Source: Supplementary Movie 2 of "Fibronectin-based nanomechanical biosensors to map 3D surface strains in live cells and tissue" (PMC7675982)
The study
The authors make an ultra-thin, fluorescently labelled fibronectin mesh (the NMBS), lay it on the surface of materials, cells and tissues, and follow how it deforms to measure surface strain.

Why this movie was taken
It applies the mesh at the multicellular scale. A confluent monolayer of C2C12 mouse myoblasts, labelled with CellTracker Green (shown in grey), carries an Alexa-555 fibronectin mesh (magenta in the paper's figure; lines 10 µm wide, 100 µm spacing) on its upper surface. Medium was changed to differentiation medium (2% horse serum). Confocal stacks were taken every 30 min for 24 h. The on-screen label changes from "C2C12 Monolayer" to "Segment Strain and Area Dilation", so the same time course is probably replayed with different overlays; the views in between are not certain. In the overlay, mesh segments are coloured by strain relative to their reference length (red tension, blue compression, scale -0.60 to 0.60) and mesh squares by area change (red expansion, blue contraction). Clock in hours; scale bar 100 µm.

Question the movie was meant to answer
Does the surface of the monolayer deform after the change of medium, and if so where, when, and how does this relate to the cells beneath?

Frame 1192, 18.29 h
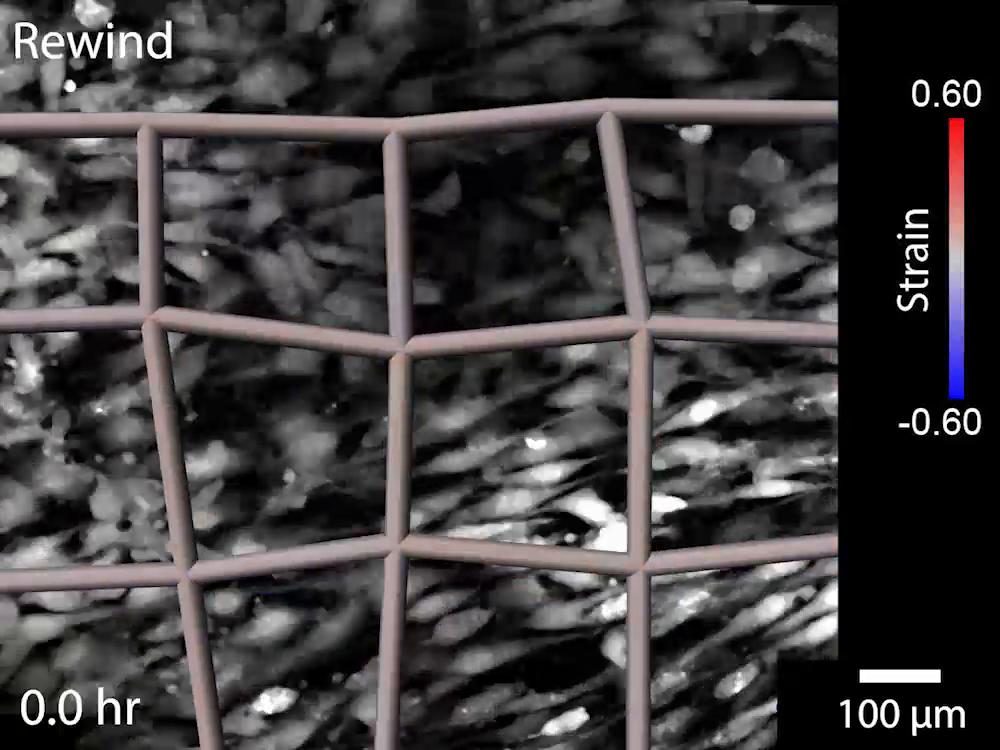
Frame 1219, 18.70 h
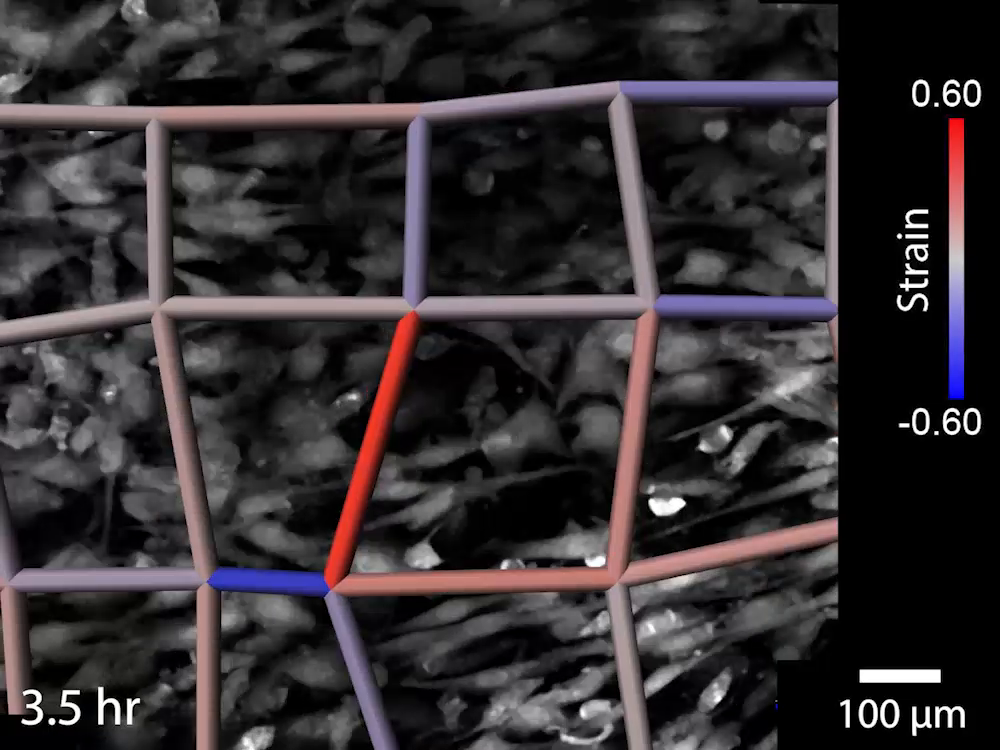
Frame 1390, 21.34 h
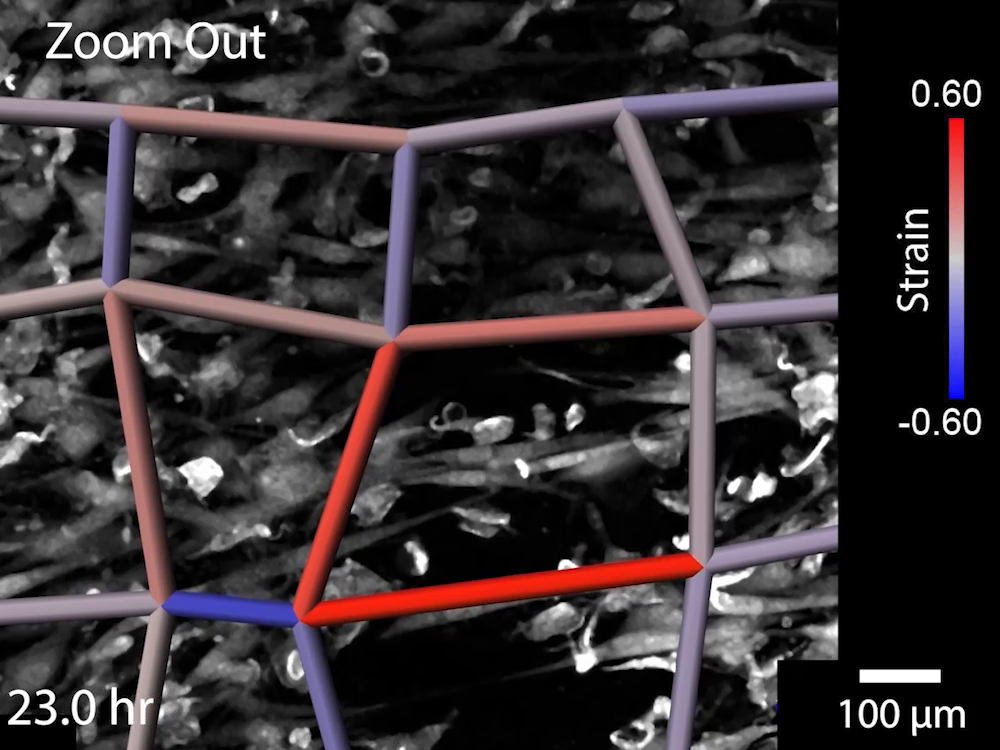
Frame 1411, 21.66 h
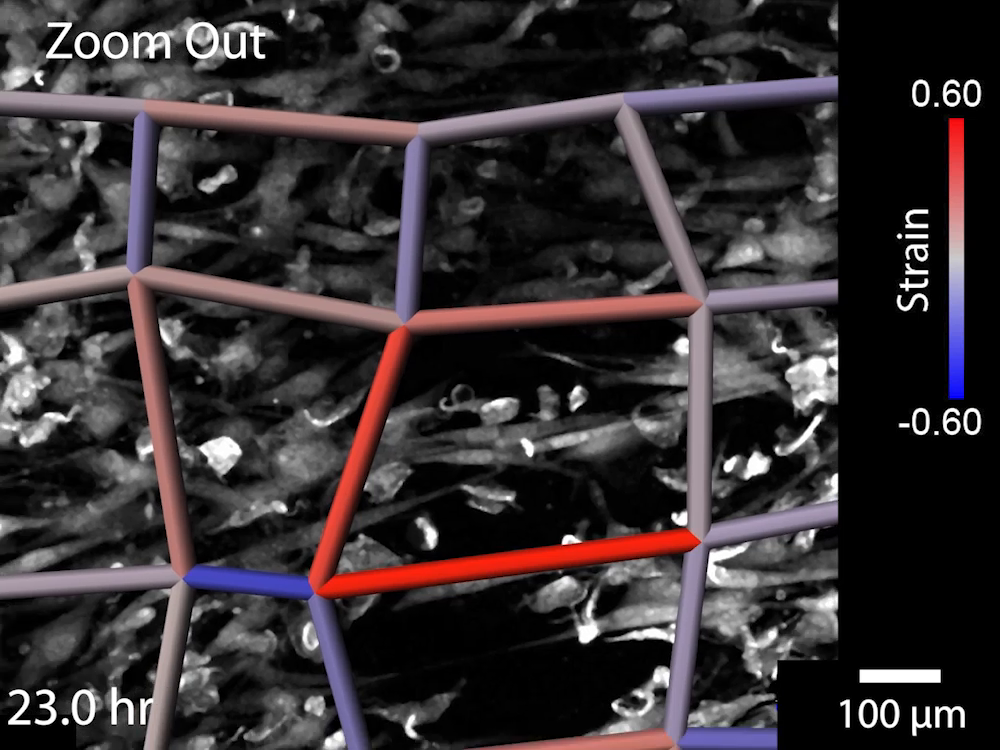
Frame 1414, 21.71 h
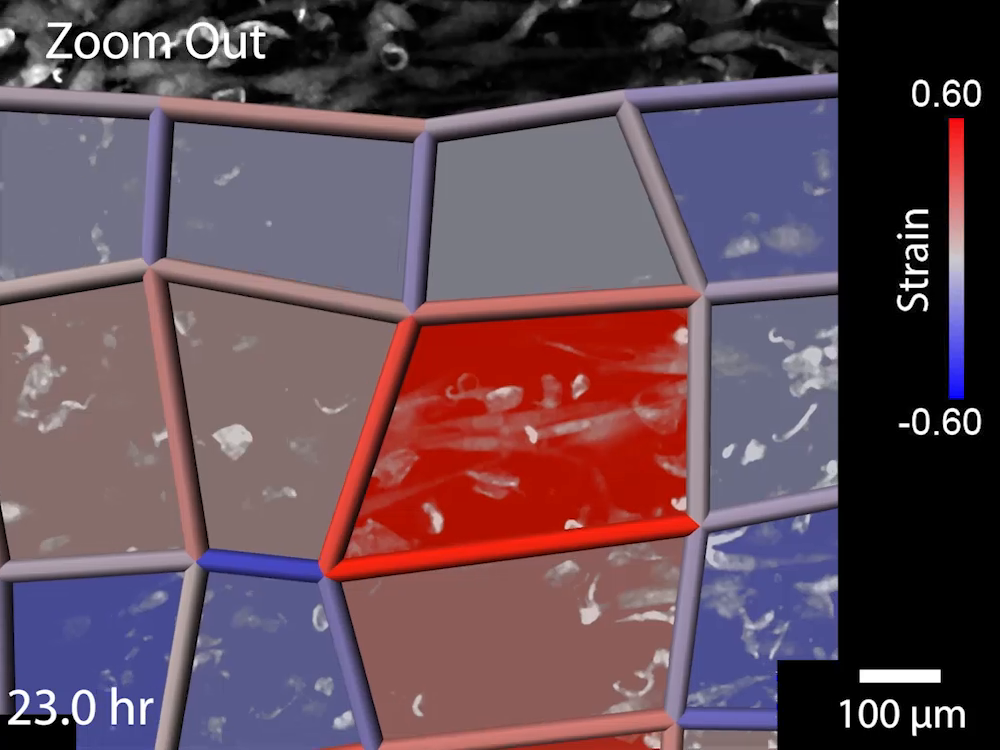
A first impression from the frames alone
The patch's main stretch direction swings from across the cell axis to along it. Seen in frames: at 6.5 h both transverse sides of this patch are stretched, while its upper edge is clearly shortened and its lower edge is neutral to slightly shortened. At 12.5 h the far side has relaxed and the lower edge is stretched. By 18.5-23 h both axial edges are long and the far side is near its starting length; only the steep side stays stretched throughout. The patch thus reaches a similar expanded area twice by different deformations. Inference: cell files may first lose lateral cohesion and part, and later slim spindles pull or withdraw along their axis. The change coincides with broad cells giving way to bundled spindles. The notes followed single edges but did not treat this as a rotation of the strain axis, which area dilation alone cannot show.

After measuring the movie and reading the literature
Stretch axis swings in one myoblast patch
In one patch of one sheet of muscle precursor cells the main direction of stretch turned by about 40 degrees over a day, mainly because the patch briefly shortened and then lengthened along the cells while staying modestly widened across them.

A fibronectin net lay on a sheet of aligned myoblasts switched to low-serum medium. The first reader proposed that one square, above a growing opening, was stretched first across the cells and later along them. I re-tracked its four crossings from the raw net signal in Movie 3, the same square at higher zoom, and compared them with the overlay in Movie 2.

This is one square in one recording: of 15 squares with a clear axis at both 6.5 and 23 h, only this one turned by more than 40 degrees. What drives it cannot be tested here, as there is no inhibitor, junction label or control.

The swing itself is real. The main stretch direction lies about 70 degrees from horizontal at 5-7.5 h and 21-30 at 20-23.5 h, while the cells stay within about 17 degrees of horizontal. It amounts to 43 degrees (33-57), survives removal of any corner, though with variable size, and survives later reference times.

The interpretation needs changing. The across-cell stretch is steady at 14-16% from 2.5 to 10 h and fades to 5%. The along-cell stretch changes most: 17%, about zero near 6 h, then 40%. The square lengthened along the cells first, so lateral parting did not come first; when most transverse it was hardly expanded. Between 3 and 9.5 h its lower edge and its right neighbour's lengthen and shorten in opposition (r -0.92), with a steadier sum. An exchange of length along the cell axis is the simplest account. The shared corner makes part of this geometric, and it does not explain the late lengthening, when the opposition is gone. Cell texture follows the decisive corner (r 0.86), but at the others only 0.36-0.52, and cells showed little of the 3-6 h shortening (-7 against -51 pixels), so slip or slack of the net may contribute.

Squares that expanded did not swing as a group. Across the sheet, area follows along-cell stretch (r 0.73-0.87) more than across-cell stretch (0.48-0.59), in line with the paper's X-bias.

The paper chose this region, and Fig. 3i already plots the dip and recovery; no strain axis is given for these cells. One point for the authors to check: the curves in Fig. 3i-k fit the row below the boxed squares better in 7 of 7 curves, and the steep side, about +0.4 by tracking and red in Movie 2, is negative in Fig. 3j. I read the curves by eye; this is a strong suspicion.

Related work treats myoblast sheets as contractile nematics. The new part is a derived angle for a single, largely plotted event, so interest is modest.

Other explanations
1. The first reader's two steps (files lose lateral cohesion and part, then spindles pull or withdraw along their axis), about 12%. For: transverse stretch is the larger component at 4.5-7.5 h; spindles are more evident later. Against: axial stretch appears first; transverse stretch fades only slowly; the swing is carried mainly by axial strain; cohesion was not labelled; 1 of 15 patches does it.
2. Mesh artefact (slack, crumpled lower left crossing at 0 h, kinked right fibre, folds on the top edge, partial slip), about 20% as main cause. For: visible crumple; arc and chord differ strongly on the right side; cells lag the mesh at 3-6 h. Against: the swing survives later reference times; cells follow the decisive corner (r 0.86); arc and chord are close on the top and bottom edges and similar on the left.
3. One mistracked corner, replay splice or camera change, under 3%. Against: independent tracking, drop-one-corner tests and a change spread over several 30 min steps.
4. Cell thinning or death (many bright curled, detached-looking cells) as driver of the late opening: compatible with the main description; not testable without a viability marker.

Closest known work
Nearest: PMC7675982 (source, opened): same patch and recording; axial oscillation, X-biased dilation and cell motility paralleling the mesh. Left as new: the strain angle and its ~43 deg swing, persistent transverse stretch of this patch, and the mismatch of Fig. 3i-k with the boxed squares.
PMC10019763 (opened, passages): C2C12 monolayers as a contractile active nematic with flows tied to orientation around defects; same cells, but about bilayering; no material strain-axis history in the passages read.
PMC13594122 (opened, passages): primary chick myoblasts as an evolving contractile nematic, with matrix remodelling, traction and strain-rate patterns near defects; no local strain-axis swing in the passages read.
PMC11141631 (opened, passages): C2C12 collective flows and matrix alignment on anisotropic substrates by PIV; no patch strain tensor in the passages read.
PMC13469578 (abstract only): nematic order, defects and spontaneous holes, MDCK-based simulation. PMC7613732 (abstract only): early transient membrane tension drop in C2C12; a different scale.

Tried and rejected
Single-corner mistracking and reference-frame crumple: rejected as causes.
Same rotation in other expanding patches: 12 patches grew by more than 15% at 23 h; median angle to the cells 33, 41, 39, 30 deg at 2.5, 6.5, 12.5, 23 h, so no group swing. One other patch (6,2) went from transverse-greater to axial-greater, but with weak early anisotropy (1.14).
Counter-phase with neighbours as the explanation of the whole course: rejected after 9.5 h (r 0.24).
Unmasked cell-flow correlation (0.76) set aside because filled mesh pixels could move with the mesh; masked value (0.56) used. Known-shift control recovered exactly (10, -6 px).
Kinked far side as an illusion of relaxation: rejected, its traced length also fell.
Eight literature searches gave no report of a strain axis swinging relative to myoblast orientation; they match only titles and abstracts.

